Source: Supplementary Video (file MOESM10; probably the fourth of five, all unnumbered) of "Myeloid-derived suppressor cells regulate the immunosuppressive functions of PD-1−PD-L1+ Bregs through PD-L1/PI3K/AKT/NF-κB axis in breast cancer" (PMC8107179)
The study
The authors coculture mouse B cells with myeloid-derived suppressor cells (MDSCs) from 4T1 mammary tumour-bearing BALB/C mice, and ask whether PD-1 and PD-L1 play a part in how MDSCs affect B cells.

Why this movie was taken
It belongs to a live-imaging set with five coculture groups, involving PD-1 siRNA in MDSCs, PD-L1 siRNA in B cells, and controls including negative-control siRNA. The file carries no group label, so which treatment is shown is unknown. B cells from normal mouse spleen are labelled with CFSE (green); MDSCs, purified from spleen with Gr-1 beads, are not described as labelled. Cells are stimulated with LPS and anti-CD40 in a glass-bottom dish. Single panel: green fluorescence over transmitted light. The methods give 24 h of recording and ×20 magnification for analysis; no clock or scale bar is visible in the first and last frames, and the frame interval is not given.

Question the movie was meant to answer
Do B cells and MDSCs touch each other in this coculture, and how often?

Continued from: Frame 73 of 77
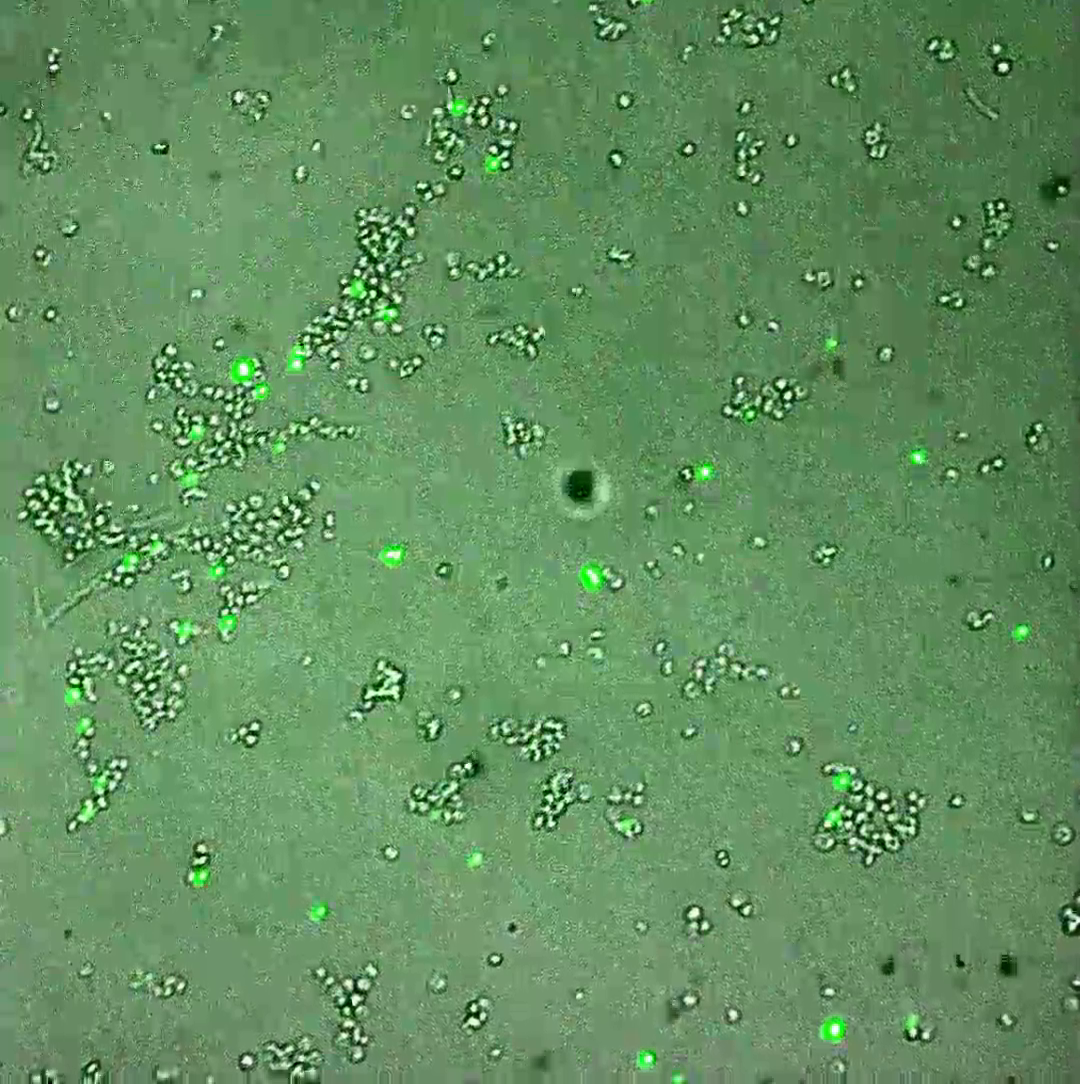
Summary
B cells and MDSCs can restrain or stimulate one another through diffusible products, or through receptors such as PD-1 and PD-L1 where their membranes meet. Forming such contacts requires cells to settle together, or to crawl, meet and adhere. In this coculture the contacts formed before recording. At frame 1, unlabelled cells, presumably mostly MDSCs, already lie in clusters and chains, with many CFSE-labelled B cells inside or beside them.

One B cell clearly changes. A very bright one beside two unlabelled cells swings its core toward level by frame 2, then turns back past its starting angle by frame 6 and holds that to the end. Otherwise B cells keep their neighbours throughout, without clear joining, separation, division or dye loss. With drift removed, at least nine in ten detected B cells end within half a cell width of where they began. Two unlabelled cells may shift or fade near frames 10 to 13, where image detail is lost. All cells drift together by about one cell width until about frame 37, then back, so this is movement of the dish or stage.

The frame interval is unknown. Frames 4 and 9 repeat the ones before them, and frames 74 to 77 repeat frame 73, so at most 71 moments are shown. Over 24 h this stillness would be striking; in a short recording it would be unremarkable.

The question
The movie answers this partly. B cells and presumed MDSCs do lie in apparent contact: by eye, roughly three-quarters of the few dozen B cells have an unlabelled neighbour, while about eight stand alone. The same arrangement is present in frames 3 and 73.

I saw no new encounters or detachments involving B cells, so a rate of contact formation cannot be measured. Adjacency may reflect settling or trapping, and binding is unresolved. MDSC identity is inferred from absent dye.

The other four movies of the set show what else these cultures can do. One is as still as this one, with similar ready-made clusters. In the other three, labelled and unlabelled cells move and most B cells have left their places within about ten frames. None carries a group label, and their frame intervals are also unknown, so the difference cannot be assigned to PD-1 or PD-L1 knockdown.

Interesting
1. A very bright B cell rocks one way and then back past its start, within frames 1 to 6, while its neighbours stay. The reversal fits a rolling doublet or loosely held cell; cortical remodelling or dying is also possible. I am confident of the change, not the cause. Unsaturated confocal imaging with a membrane dye and a death marker would distinguish these.

2. B cells and unlabelled cells line up along straight strands in the dense region. Fibres or scratches are likeliest. Extracellular DNA is possible: in other work, 4T1-bearing mice had raised plasma DNA, and 4T1 exosomes made neutrophils from G-CSF-treated mice release DNA traps (PMC5526939). Either could hold both populations without specific receptors. My confidence in the DNA explanation is low. A membrane-impermeant DNA dye, DNase treatment and a cell-free dish would test it.

3. Despite LPS and anti-CD40, neither population visibly crawls, and B cells do not clearly enlarge or divide, whereas cells move freely in three other movies of the set. A short recording, poor health, cooling, firm clumping or the treatment itself could explain this. I am sure of the stillness, unsure why. Timestamps, group labels, viability dyes, temperature logging and activation markers such as CD69 and CD86 would separate these.

